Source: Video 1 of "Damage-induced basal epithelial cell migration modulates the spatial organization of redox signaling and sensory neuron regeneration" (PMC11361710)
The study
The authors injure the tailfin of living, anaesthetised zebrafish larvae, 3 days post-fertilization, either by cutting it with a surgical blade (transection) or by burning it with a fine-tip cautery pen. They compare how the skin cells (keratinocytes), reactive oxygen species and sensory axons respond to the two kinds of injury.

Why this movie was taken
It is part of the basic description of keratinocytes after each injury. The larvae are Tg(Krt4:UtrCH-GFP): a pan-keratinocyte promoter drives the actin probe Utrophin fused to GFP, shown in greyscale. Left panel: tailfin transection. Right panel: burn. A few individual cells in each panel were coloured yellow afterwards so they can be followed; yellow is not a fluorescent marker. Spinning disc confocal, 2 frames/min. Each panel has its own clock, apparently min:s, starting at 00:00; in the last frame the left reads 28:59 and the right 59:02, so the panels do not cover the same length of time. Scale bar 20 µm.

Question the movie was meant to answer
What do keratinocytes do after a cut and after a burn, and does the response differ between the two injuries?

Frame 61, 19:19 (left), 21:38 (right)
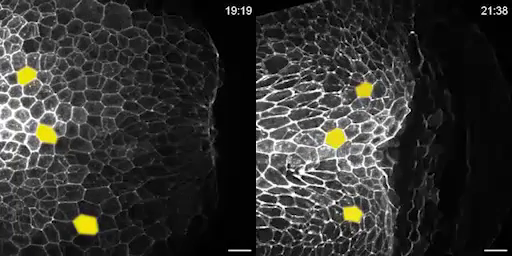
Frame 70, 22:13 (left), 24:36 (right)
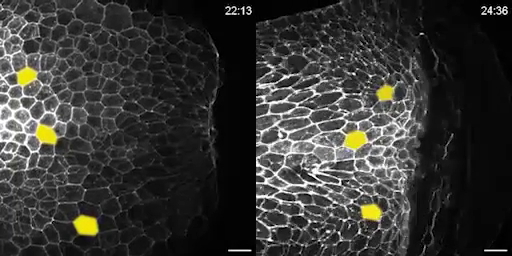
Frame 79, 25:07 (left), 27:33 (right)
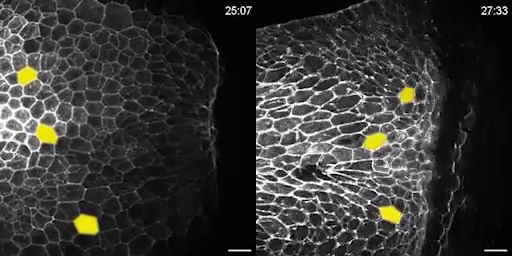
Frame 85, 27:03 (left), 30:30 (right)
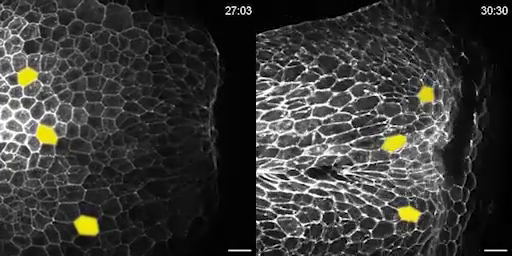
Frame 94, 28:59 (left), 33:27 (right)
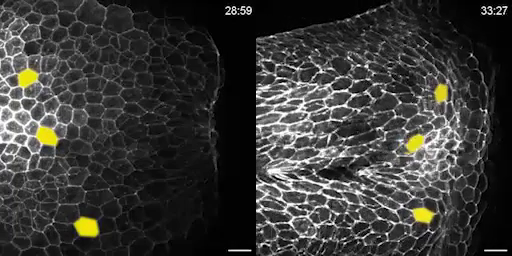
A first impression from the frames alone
Lateral fin margin sweeps into view, so the whole tail may narrow or slide tailward. Seen: one lateral fin margin is outside the field early, enters at about 22-25 min during the surge, and lies roughly 40-50 µm inside the field at its rear end by 59 min. It slopes toward a corner that sharpens into a lobe. Inference: either the fin narrows as the sheet extends (tissue-scale convergence), or a narrower proximal part of the tail slides distally while the burned tip curls and holds the apparent border still. The second reading weakens the earlier argument that the nearly fixed tip border rules out whole-fin movement as a main contribution.

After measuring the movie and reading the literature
Burned fish tail fin narrows as skin slides
After a burn, the skin of one young zebrafish's tail fin slid towards the injury and drew closer together sideways, and the paper's own outlines of two other burned fish also narrow while the tip of the body rod inside the tail does not move towards the wound.

After a burn, skin of the larval tail fin streams toward the injury for most of an hour. The first reader saw one flank of the fin, outside the picture at first, sweep into it, and asked whether the fin narrows or the tail slides.

What could not be tested comes first: this movie has no deep-tissue marker and shows one flank, so fin width and tail sliding cannot be separated directly in this larva.

The sweep is real in 1 of 1 burned larva. The flank enters at the rear corner at about 15-17 min, earlier than stated, and ends about 46 µm inside. During the surge, half to two thirds of its descent at a fixed column is skin sliding along an oblique outline; much of the rest is sideways motion, and the budget closes only to a few pixels. After 39 min the evidence conflicts: a dark patch and marked cells shift down with the margin, as in drift, but flow beside the margin again shows mainly sliding.

The skin also narrows. One pair of marked cells comes 14-17% closer by 26-34 min; the pair in the cut fin does not. Flow compression from step 10 to 32 exceeds the cut panel. In the first period it does not: the cut panel shows similar compression while its field shifts.

Does the whole tail slide? Probably not. Skin displacement is uneven across the fin. In Video 3, 3 of 3 unlabelled bodies do not travel tailward, although the view drifts. The best wide-field comparison is in the paper's ROS figures. In 2 of 2 control burned larvae the notochord tip does not move distally while the drawn outline at its level narrows by about 17% (Figure 5D, 20 min; partly recovered at 60) and 20% (Figure 4D, 40 min). The single isotonic and CK666 larvae narrow little. These are hand-drawn lines read by eye, one larva per condition. Curling or roll could also foreshorten a projected width.

The source passages I read never mention narrowing, but its figures draw it. Contraction of the fin fold within 30 min of cutting is known, as is axial trunk shortening after tail excision; burned tissue is known to curl. What remains is a transverse case of a known kind of wound contraction. Its cause, including traction by the skin, is untested. Fin width at the notochord tip in the existing control, CK666 and isotonic recordings would settle the size of the effect and whether it repeats.

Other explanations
(a) Whole tapered tail slides distally while the burned tip curls: about 15% as main cause. For: much of the descent is advective; burned tissue curls in this lab's protocol; in this larva no deep mark is readable in the surge. Against: uneven skin speed; 3 of 3 Video 3 bodies and 2 of 2 notochord tips in control outlines do not go distally; dark patch, readable only after about 34 min, goes from x=101 to 89 px while nearby skin moves 40-50 px per ten steps. A partial slide of up to about 50 px over steps 20-32 is not excluded.
(b) Stage drift, tilt or roll: about 15% as main cause; a possible contributor, especially after 39 min. Drift cannot shorten a cell pair; roll or tip curl could foreshorten a projection, and this was not tested because no z-data are given.
(c) Brightening reveals a margin that was there: under 5%. It is a moving contour against black, though brightness does rise.

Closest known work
Nearest: PMC3527495 (Mateus 2012, opened at keywords): fin-fold cut gives abrupt epidermal contraction with an actomyosin cable, complete by about 30 min. Same: tissue-scale contraction on this time scale. Differs: cut, 2 dpf, no fin-width narrowing in passages read.
PMC6167316 (Romero 2018, opened): tail excision shortens the trunk by 4.4% on average at 2 h, with mass epithelial movement suggested as the force. Differs: axial.
PMC7721437 (Kennard & Theriot 2020, opened at keywords): rapid basal migration and superficial purse string after laceration; no margin narrowing in passages read.
PMC6602581 (Miskolci 2019, opened at keywords): same burn, tissue curls up; no first-hour width in passages read.
PMC11023313 and PMC13072079: abstract openings only; isotonic burn treatment, and xylazine-induced skin contraction.
Left as new: transverse narrowing of a burned fin in the first 20-40 min, measured in one larva and read from outlines in two more.

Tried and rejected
Repeated frames were removed. Integer-pixel flow could have rounded off slow motion, so it was rerun with subpixel peaks; surge results hold, but my earlier view that late descent is mostly common drift does not, and is withdrawn. My earlier statement that the cut panel shows no compression is also corrected: it shows -0.040 in its first 5 steps. Right tip border: stable to about 30 min, then threshold readings fall 5-40 px by row, so not a fixed marker. Video 3 burn-band height falls from 365 to 283 px by step 50, but the band is clipped below and new signal appears, so it is not used as width; its median x advances 266 to 292 px early and is 252 px at the end, so it does not show lasting tailward travel. Video 4: no margin, and holes not proven deep. Convergent extension: not supported in this field, dudx is negative or near zero while dvdy is negative, though cells visibly elongate. Dark-patch centroid comes from a fixed-percentile threshold, so its size is set by the method and only its position is used.

